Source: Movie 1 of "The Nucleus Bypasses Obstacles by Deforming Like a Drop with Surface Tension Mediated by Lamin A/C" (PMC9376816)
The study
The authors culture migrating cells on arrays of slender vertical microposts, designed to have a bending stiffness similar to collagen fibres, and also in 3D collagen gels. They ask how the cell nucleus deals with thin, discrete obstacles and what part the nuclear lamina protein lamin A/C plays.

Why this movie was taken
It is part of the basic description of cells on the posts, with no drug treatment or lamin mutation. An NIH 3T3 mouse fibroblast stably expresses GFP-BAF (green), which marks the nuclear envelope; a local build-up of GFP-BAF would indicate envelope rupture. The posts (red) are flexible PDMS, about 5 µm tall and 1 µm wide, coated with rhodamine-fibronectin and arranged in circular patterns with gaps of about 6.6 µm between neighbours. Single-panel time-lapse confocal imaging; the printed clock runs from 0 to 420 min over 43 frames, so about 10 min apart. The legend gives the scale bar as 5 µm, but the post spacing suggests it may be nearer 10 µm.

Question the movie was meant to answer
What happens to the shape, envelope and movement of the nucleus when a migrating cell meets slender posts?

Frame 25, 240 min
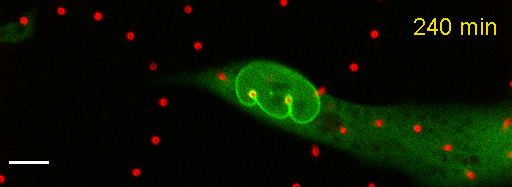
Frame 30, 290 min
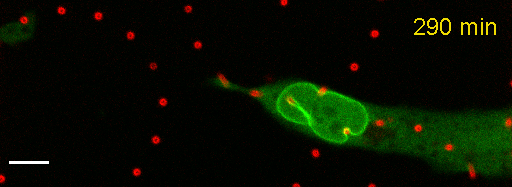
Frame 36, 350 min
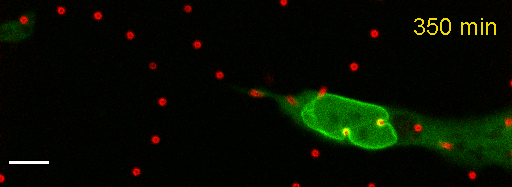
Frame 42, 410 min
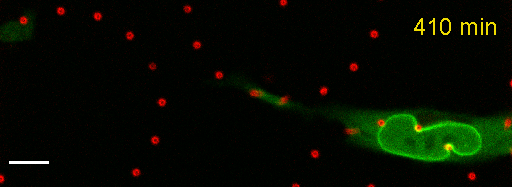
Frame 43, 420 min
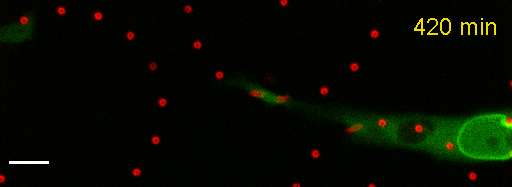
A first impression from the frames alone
During the fastest surge the nucleus moves through the cytoplasm and outruns it, rather than being carried with it. Seen: the large GFP-poor body stays near the ninth post from about 380 to 420 min while the nucleus passes it. Over the same steps the GFP-containing cytoplasm behind the nucleus lengthens, from a short wedge close to the rear envelope at 390 min to a stretch of more than two post gaps at 420 min. Inference: if cortical squeezing from behind drove the surge, the rear cell margin should stay close behind the nucleus. A widening cytoplasm-filled gap fits better with a forward pull on the nucleus (LINC-coupled actomyosin or microtubule motors) or with elastic release of the nucleus itself. This weakens the notes' suggestion that rear release helped, and the surge may differ in mechanism from earlier steps, when the GFP-poor body kept ahead of the nucleus. The body could be pinned by the ninth post, so the rear cytoplasm is the stronger evidence.

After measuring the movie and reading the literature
Nucleus leaps ahead of the cell's rear
In one fibroblast, during the last half hour of the movie, the nucleus speeds up sharply and leaves behind a cytoplasm-filled stretch of cell that stays hooked on posts; the cause is not settled.

The mechanism cannot be tested here: no myosin, LINC or microtubule perturbation, one optical plane, 10-min sampling, and one surge in one cell. The one causal test available, whether rear release brings a surge, was mixed: 2 of 5 release episodes were followed by a fast step.

The observation itself is real. The nucleus creeps at a median of about 8 px (1.6 µm) per frame, then moves 20, 35 and at least 49 px in the last three steps. The rear does not keep up: the rear envelope advances 108 px and the rear margin 30 px, so the gap grows from 31 to 108 px and stays filled with cytoplasm. The GFP-poor body, which had travelled ahead of the nucleus for six hours, ends 50 px behind its centre.

"Moves through the cytoplasm" needs narrowing. The body ends around post 9 and the rear margin stops at a post bent forward, so both landmarks may be anchored. A smaller dark lobe first went forward with the nucleus and then fell back. What is shown is that the nucleus outran the post-anchored rear. Cytoplasmic flow was not tracked.

The reader's mechanism is partly supported. Squeezing from behind predicts a shrinking rear compartment; in this plane it grew about fourfold. But the claim that the movie weakens rear release does not stand either. Post D relaxes from 4.1 to 0.7 px by the first fast step, and post C falls from 5.0 to 2.9 px, then reverses. Against a clean release story, post B barely dips, post E loads, and three earlier releases brought no surge. Tail GFP rises, but only to a level seen an hour earlier. A tug-of-war with partial loss of rear grip is my best reading at about 45%; a plain rise in forward pull is close behind. Recoil is less likely, since area and minor axis barely change and the authors argue that stored elastic energy dissipates on this time scale.

Nor is the pattern wholly special: gaps of 60-74 px opened earlier and closed when the rear retracted, and the movie ends before the last one could. Of five other movies, none shows it clearly and only one was testable.

The source paper reports unimpeded motion and pooled speeds; its Fig 1D excerpt ends before the surge, and Figs 2, 3, 4 and S1 do not show it. Stepwise nuclear advance with rear release is known, as is the tug-of-war. This is one more example of a known kind.

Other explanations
1. Rise in forward pull, rear release incidental (about 30%). For: nucleus outruns margin and body; 3 of 5 releases brought no surge. Against: front post H (451,146) unloads from 4.8 to 1.4 px during the surge, though the nucleus reaches it then.
2. Pop through a narrow cell neck, or nuclear recoil (about 12%). For: width at x=460 was 37 px at frame 40, below the nuclear minor axis of 45, then 54 at frame 42. Against: area and minor axis barely change, frames 40-42; the authors argue elastic energy in the nucleus dissipates on this time scale.
3. Rear cortical squeezing (about 8%). Against: the rear compartment grows about fourfold in plane. Out-of-plane volume unmeasured.
4. Focus, segmentation or timing artefact (about 5%). Against: regular clock, small drift, nine settings agree on net widening.
The body's stall alone is probably hooking on post 9; that does not explain the rear gap.

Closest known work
Nearest opened: PMC6627020 (keyword passages). HT1080 nuclei in collagen or pores move in steps, 0.87 vs 0.15 µm/min, tied to nuclear rounding, with a proposed cycle ending in rear release and rapid forward pushing. Same: saltatory speed peaks, rear release. Differs: there the nucleus rounds and cell-body peaks are often synchronous; here no rounding and the rear margin lags.
PMC12867410 (review, keyword passages): fibroblast nuclear position as a front-rear actomyosin tug-of-war; pressure and piston models. It covers the mechanism class.
Abstracts only: PMC11338266, PMC7480866, PMC2440755, PMC7490296. Not opened, named in the review: Petrie 2014 PMC5248932, Keys 2024 PMC11234373.
Left as new: one example on a post array in which the nucleus passes its perinuclear body and a rear post's pull reverses.

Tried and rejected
Rear release as a sufficient trigger: rejected, 2 of 5 episodes. A gap unique to the end: rejected, earlier gaps of 60-74 px. Drift: about 1 px. Margin settings: all nine agree on net widening, frames 39 to 43, though two radius-5 settings dip at frame 42 because tail is included. The body tracker locked onto post 9 at frame 38, so that point was dropped. First Movie 2 mask failed; second is contaminated. Small dark dots at posts in frame 43 were not used as landmarks.

